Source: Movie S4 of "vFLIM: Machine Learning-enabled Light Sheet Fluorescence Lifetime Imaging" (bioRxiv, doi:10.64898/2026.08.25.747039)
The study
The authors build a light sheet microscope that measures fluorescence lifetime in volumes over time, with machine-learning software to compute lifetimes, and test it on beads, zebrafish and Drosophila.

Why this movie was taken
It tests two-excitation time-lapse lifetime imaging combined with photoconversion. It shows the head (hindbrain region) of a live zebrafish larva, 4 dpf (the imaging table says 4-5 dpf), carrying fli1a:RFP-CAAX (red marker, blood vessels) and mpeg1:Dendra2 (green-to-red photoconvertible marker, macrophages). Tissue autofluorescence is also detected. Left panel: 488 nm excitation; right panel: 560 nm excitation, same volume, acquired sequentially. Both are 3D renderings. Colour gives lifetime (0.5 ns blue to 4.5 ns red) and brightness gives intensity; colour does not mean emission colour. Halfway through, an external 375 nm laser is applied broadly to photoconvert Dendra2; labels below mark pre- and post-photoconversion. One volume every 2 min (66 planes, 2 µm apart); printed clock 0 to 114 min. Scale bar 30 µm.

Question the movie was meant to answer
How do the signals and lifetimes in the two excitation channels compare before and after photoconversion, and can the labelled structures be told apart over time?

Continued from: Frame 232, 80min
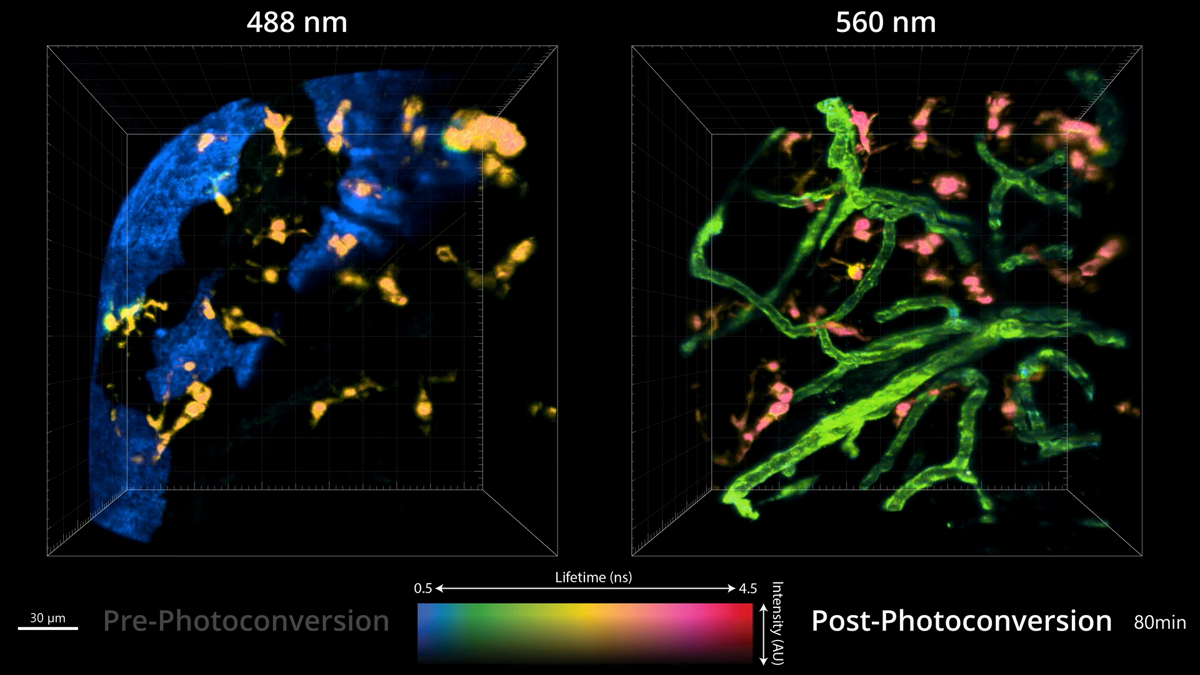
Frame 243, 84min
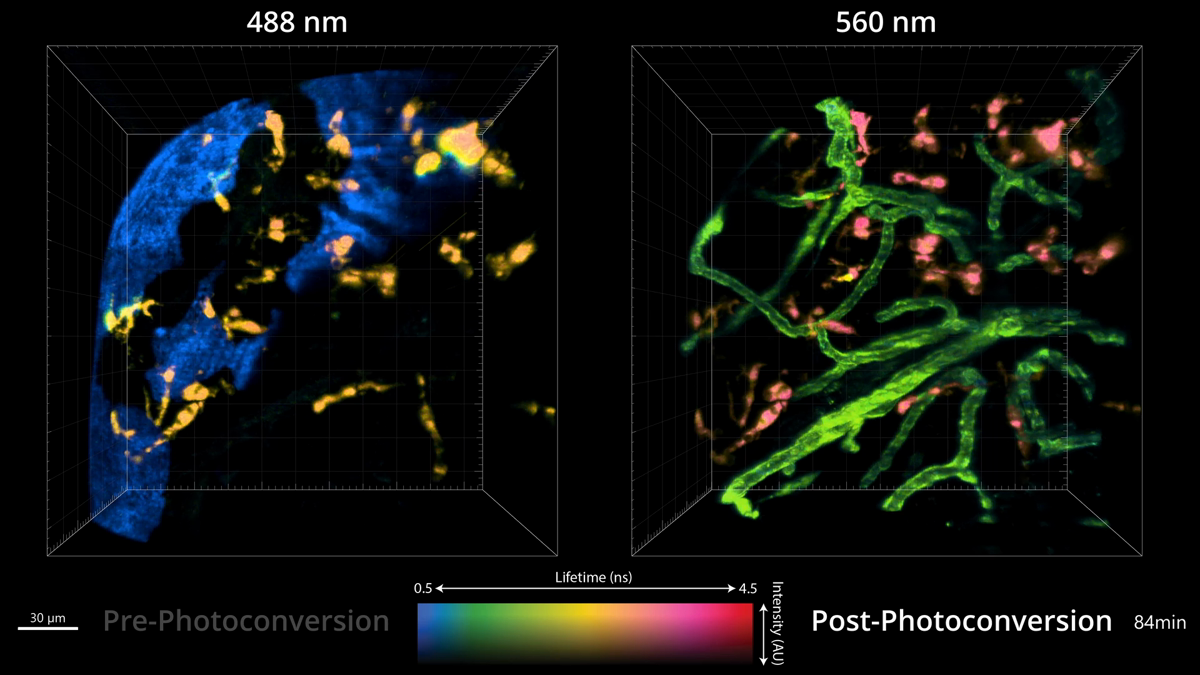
Several macrophages commit to new fronts at once, and the lowest one moves fastest. It pushes a thin process outward by 82 min, then drains its round body into it, leaving by 84 min a rod roughly 50 µm long with a bulb at the leading end. Its tip gains about 20-25 µm in 4 min, consistent with actin-driven extension followed by contraction behind. Its neighbour stays in place while its strand fills out into a more even rod.

On the deeper autofluorescent patch, a compact macrophage sends a lobed arm about 20 µm out between 82 and 84 min. The edge macrophage pulls in its outer end; a separate lobe brightens beside it, either its own front or a second cell.

The intermediate-lifetime cell flattens into a branched shape under both excitations. Its bright spot shrinks and sits to one side, toward the new process, with long-lifetime Dendra2 on the other. The spot's material is therefore carried within the moving cell but not mixed evenly through it, as a compartment of RFP would behave; whether it is RFP stays unproven. Endothelium and lifetime separation are unchanged.

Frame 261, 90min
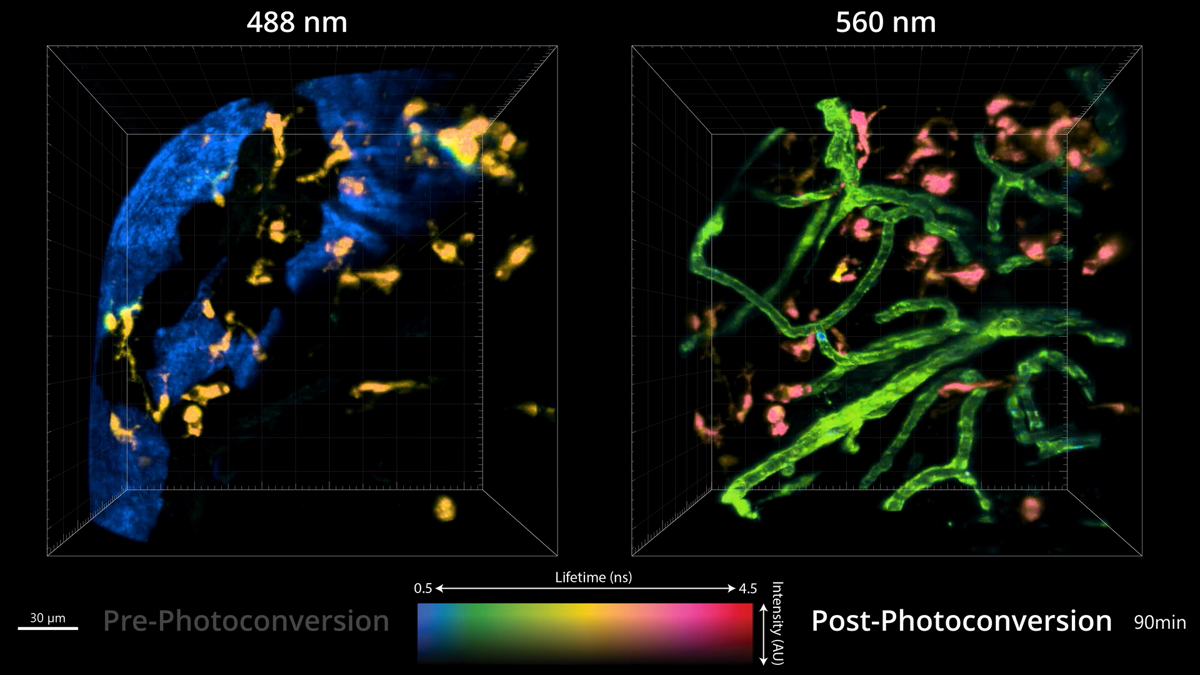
The lowest macrophage finishes its run by bringing its rear up to the front. Its bulk drains into the leading end within 2 min, shifting about 20 µm, then advances about as far again more slowly and is round by 88 min, with no strand visible behind it. This fits rear contraction, then loss of polarity. Its neighbour gathers its beaded rear and slides roughly 15 µm along its thin leading process.

Above the autofluorescent tissue, another macrophage throws out an arm of about 20 µm after 88 min. On the deeper patch, the lobed arm contracts and two diverging processes replace it, unless two cells overlap.

The intermediate-lifetime cell draws out into two lobes by 86-88 min, one reading about 2.3-2.5 ns and the other as long as ordinary converted macrophages. By 90 min the intermediate lobe is larger again. This sorting into one lobe fits a discrete RFP-bearing compartment, though two touching cells are not excluded.

Vessel layout and Dendra2–RFP separation persist. Small short-lifetime spots appear on vessels at changing places, lasting about one volume; they may be blood-borne cells or particles, or fitting errors.

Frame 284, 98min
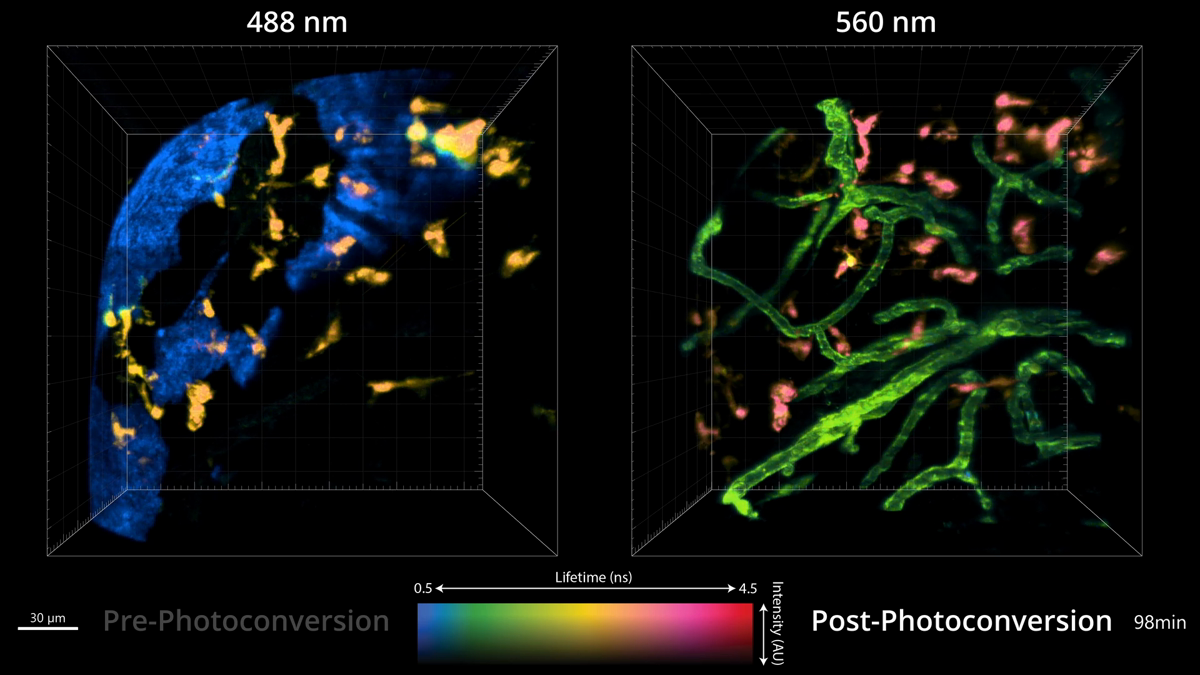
The lowest macrophage, which rounded up after its run, disappears from both channels between 90 and 92 min. Loss from both fits migration out of the imaged volume; a distant jump is unlikely. A different, slender macrophage appears near the large vessel trunk in the same interval, stretching about 30 µm, then shortens into a spindle. It probably rose from another depth or separated from the cells just above it.

The arched macrophage above the autofluorescent tissue gathers its bulk toward the vessel junction by 96 min, sends a thin process that way, then partly draws it in. At the edge, macrophages crowd into one rounded mass by 94 min and separate into several bodies by 98 min. Temporary contact or overlap explains this more readily than fusion.

The intermediate-lifetime cell regrows fine branches around its bright spot, whose source remains unresolved. Short-lifetime patches multiply along vessels at 96 min and largely vanish by 98 min, still compatible with passing blood-borne material or fitting errors. Endothelial layout and Dendra2–RFP separation persist.

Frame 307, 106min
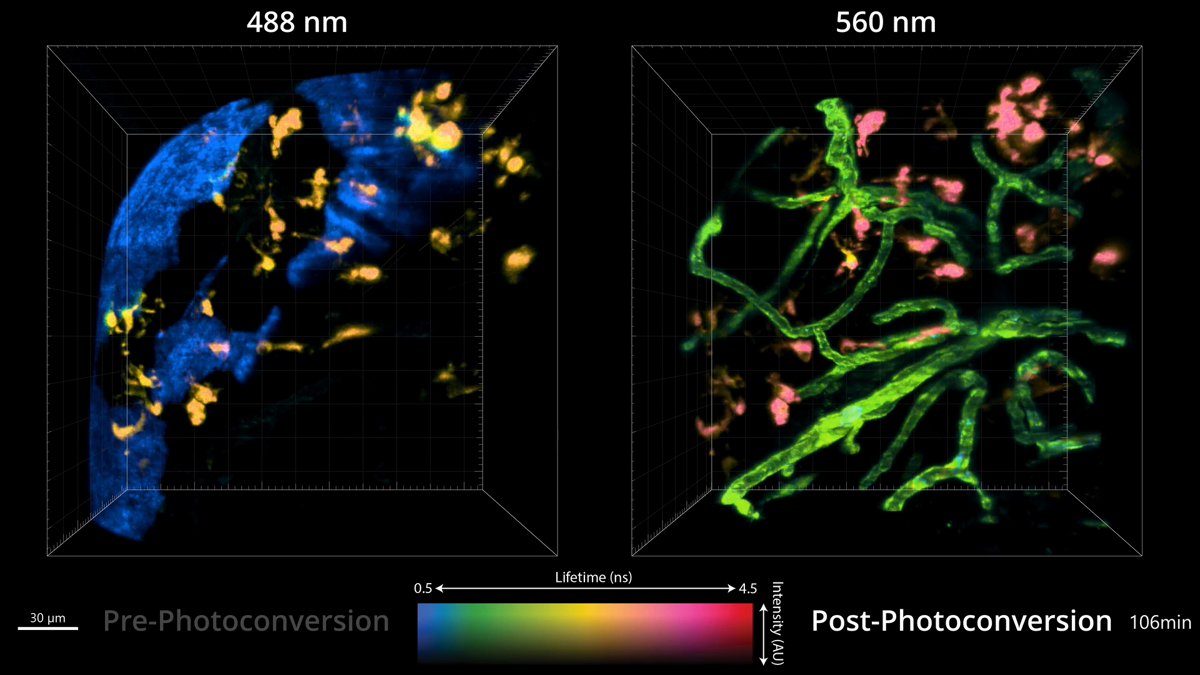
The macrophages near the large trunk separate along different courses. The slender cell below it carries its body about 30 µm along the process it had laid down at 98 min. By 104-106 min it is a dim, branched cell near a looping vessel, probably pausing or moving deeper. The spindle above sends a thin strand back toward the cell on the autofluorescent patch by 104 min, and that cell then appears drawn out off the patch. By 106 min a gap separates them, so any contact was brief or just projected overlap.

A long macrophage lying beside the upper vessel pulls in the arm it had toward the vessel junction and gathers its bulk at the opposite end by 102-104 min. The arched macrophage keeps its own probe instead: it holds a process of roughly 25 µm toward the same junction until 104 min, then retracts it into an upright body within 2 min, consistent with contraction after exploratory extension.

The edge macrophages regroup into a many-lobed cluster, which fits repeated contact or overlap. Endothelial layout and Dendra2–RFP separation persist; short-lifetime vessel patches still come and go.

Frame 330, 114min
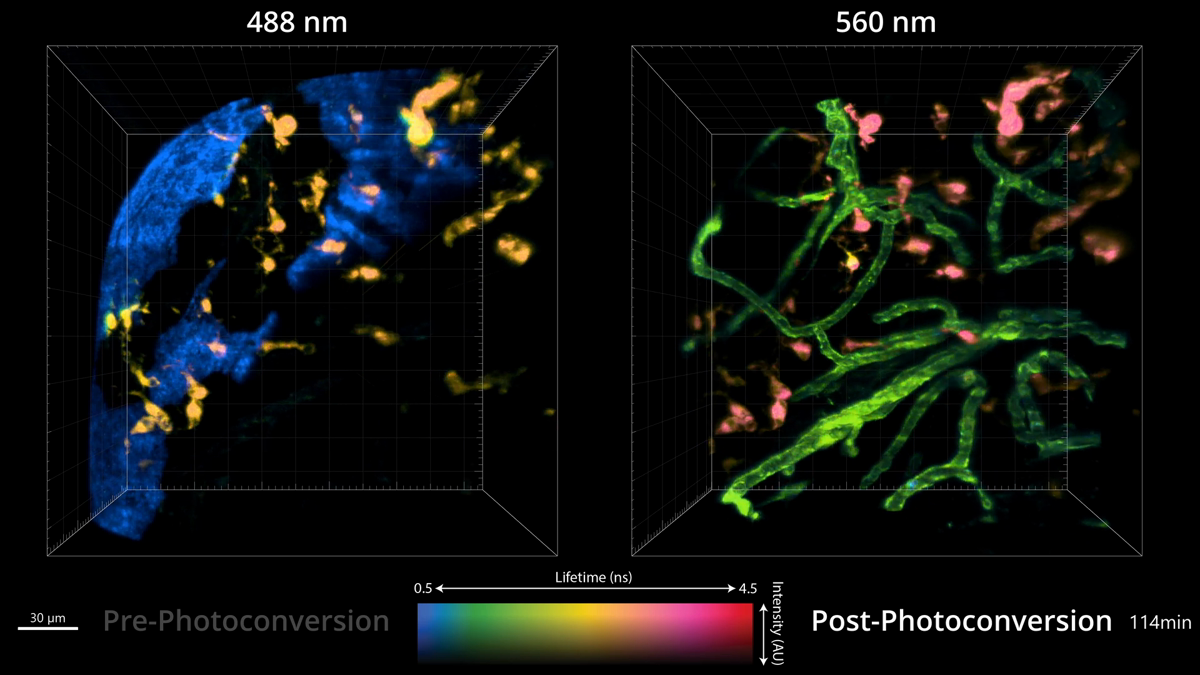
The macrophages are still remodelling at the end of the movie, almost an hour after conversion. The cell near the looping vessel, which I thought might be moving deeper, had only paused: it pushes out a fine process by 110-112 min and fills it into a rod of roughly 30 µm by 114 min. The spindle beside the trunk instead draws in its rear, becomes compact and slides about 15 µm along the vessel's projected path, as expected of actomyosin contraction. A strand briefly bridges the upright macrophage and a neighbour around 110 min but is gone by 114 min, so any contact was short.

Toward the volume's edge, a rounded macrophage sends a thin, beaded process outward at 108 min that thickens into a strand of about 50 µm by 112 min, reaching the cells beyond it; it may be one stretched cell or two meeting. The edge cluster branches, then condenses into one bent mass; overlap or close contact remains likelier than fusion.

Converted Dendra2 keeps its long lifetime, and endothelial RFP stays near 1.5 ns in an unchanged vessel network. Lifetime therefore still separates the two in the 560 nm channel. The exception is the intermediate-lifetime cell, whose bright spot persists at about 2.5 ns and could be RFP-bearing cargo or another mixed signal.

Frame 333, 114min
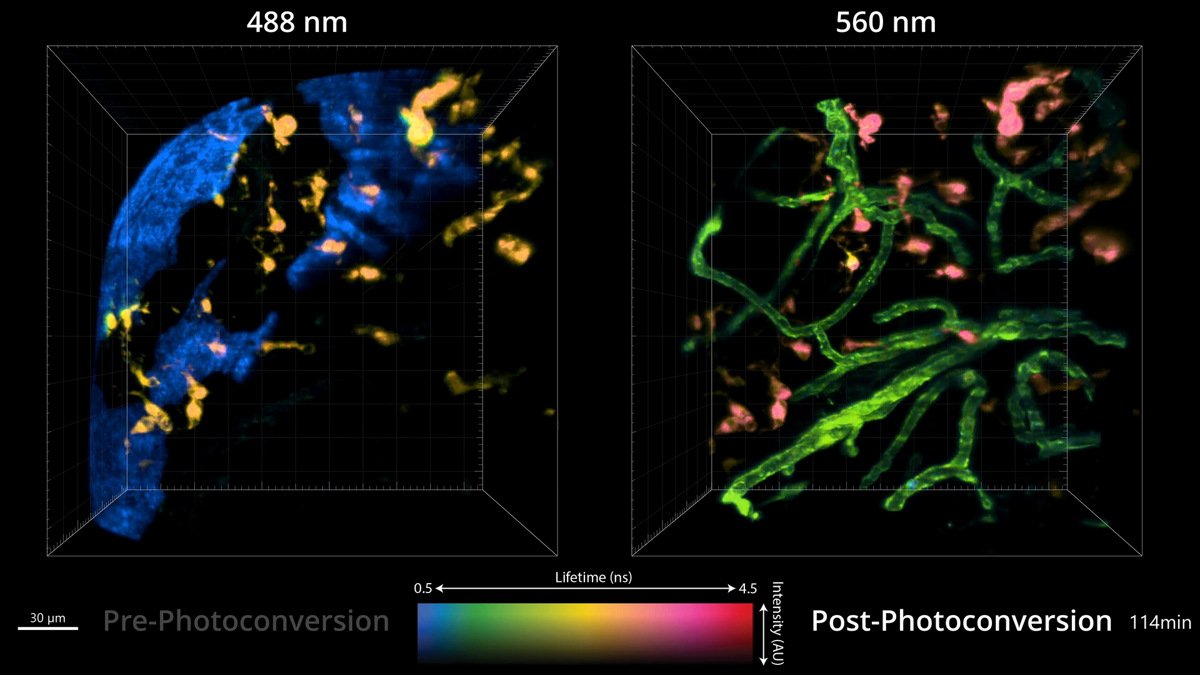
The macrophages and vessels show no change here because the clock stays at 114 min and the same last volume is being held. No biological time has passed, so this stillness does not mean the macrophages have stopped moving; they were still extending and retracting processes up to this volume.

The held volume does show that macrophages differ under 488 nm. Cells along the outer autofluorescent strip read nearer 2.4 ns, while most deeper ones read about 2.7-2.9 ns. The outer cells already read lower before conversion, near 2.3 ns against 2.5 ns for the deeper ones, so short-lifetime autofluorescence mixed into their signal probably explains part of the gap; weaker conversion there could add to it. Under 560 nm, most macrophages remain well above the roughly 1.5 ns of endothelial RFP, and the intermediate-lifetime cell stays unexplained.

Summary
Endothelial tubes supply the larval hindbrain while mpeg1-positive macrophages, perhaps including microglia, survey around them. Over 114 min the vessel network kept its layout, though its RFP dimmed by about a quarter before conversion and further after it, probably from bleaching. The macrophages kept remodelling: most extended, filled and withdrew processes near one place, probably by actin-driven protrusion and myosin contraction, which the movie does not label. One ran about 75 µm by 12 min, then shuttled back and forth along the same path until 56 min.

Before conversion, Dendra2 read about 2.5 ns under 488 nm, and macrophages were essentially absent under 560 nm, except one that carried a spot of vessel-like lifetime from the start and probably squeezed past a thin vessel at 34-36 min. By 58 min, violet light had converted part of the existing protein, so macrophages appeared under 560 nm at about 2.9-3.4 ns. They stayed motile: the shuttling cell made another fast run at 82-90 min before leaving view, and others were still reshaping at 114 min. Converted Dendra2 moved with its cells throughout.

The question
The movie answers this clearly for most structures. Up to 56 min, 488 nm shows macrophages (about 2.5 ns) and short-lifetime autofluorescent tissue, while 560 nm shows mainly endothelial RFP (about 1.5 ns). From 58 min, macrophages appear in both channels. They read slightly longer under 488 nm, about 2.7 ns, and well above RFP under 560 nm. The 74, 98 and 114 min frames show that this separation lasts. It remains partial for one intermediate-lifetime cell, for cells lying over dim vessels at the volume's edge, and for cells over autofluorescent tissue, which read low even before conversion. Values are read from a display scale, and there is no unconverted control.

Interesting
1. One macrophage carried a vessel-like 560 nm spot from 0 min. The spot moved with it, was drawn into a strand at a vessel wall at 20-34 min, reappeared inside the cell across the vessel, and read 2.3-2.5 ns after conversion, often confined to one part of the cell. Engulfed endothelial RFP mixed with red Dendra2 would explain this; zebrafish wound macrophages do take up endothelial material [PMC6028026]. I am confident the signal belongs to the cell, but only moderately sure it is cargo rather than RFP made by the cell. Single-plane imaging, multi-component lifetime fits and a lysosome marker could test this, with RFP-negative siblings as controls.

2. A macrophage shuttled along one path, turning at about 14, 24, 38, 44 and 52-54 min at 5-9 µm/min, well above the 2.2-2.4 µm/min average of macrophages near the embryonic aorta [PMC8115330]. This could be local search, confinement or guidance by a tissue track. I am confident of the reversals, but not of the cause. Faster 3D tracking with actin and tissue-boundary markers would help.

3. Macrophages crowded at the volume's edge from 72-80 min, about 15-20 min after the violet light, and kept regrouping to the end. Recruitment to violet-light damage is possible, but my confidence is low: bright macrophages were also there at 0 min, and large ones also appear late at an edge in the study's Movie S3, for which no photoconversion is described. Unexposed larvae and a wider field would test this.

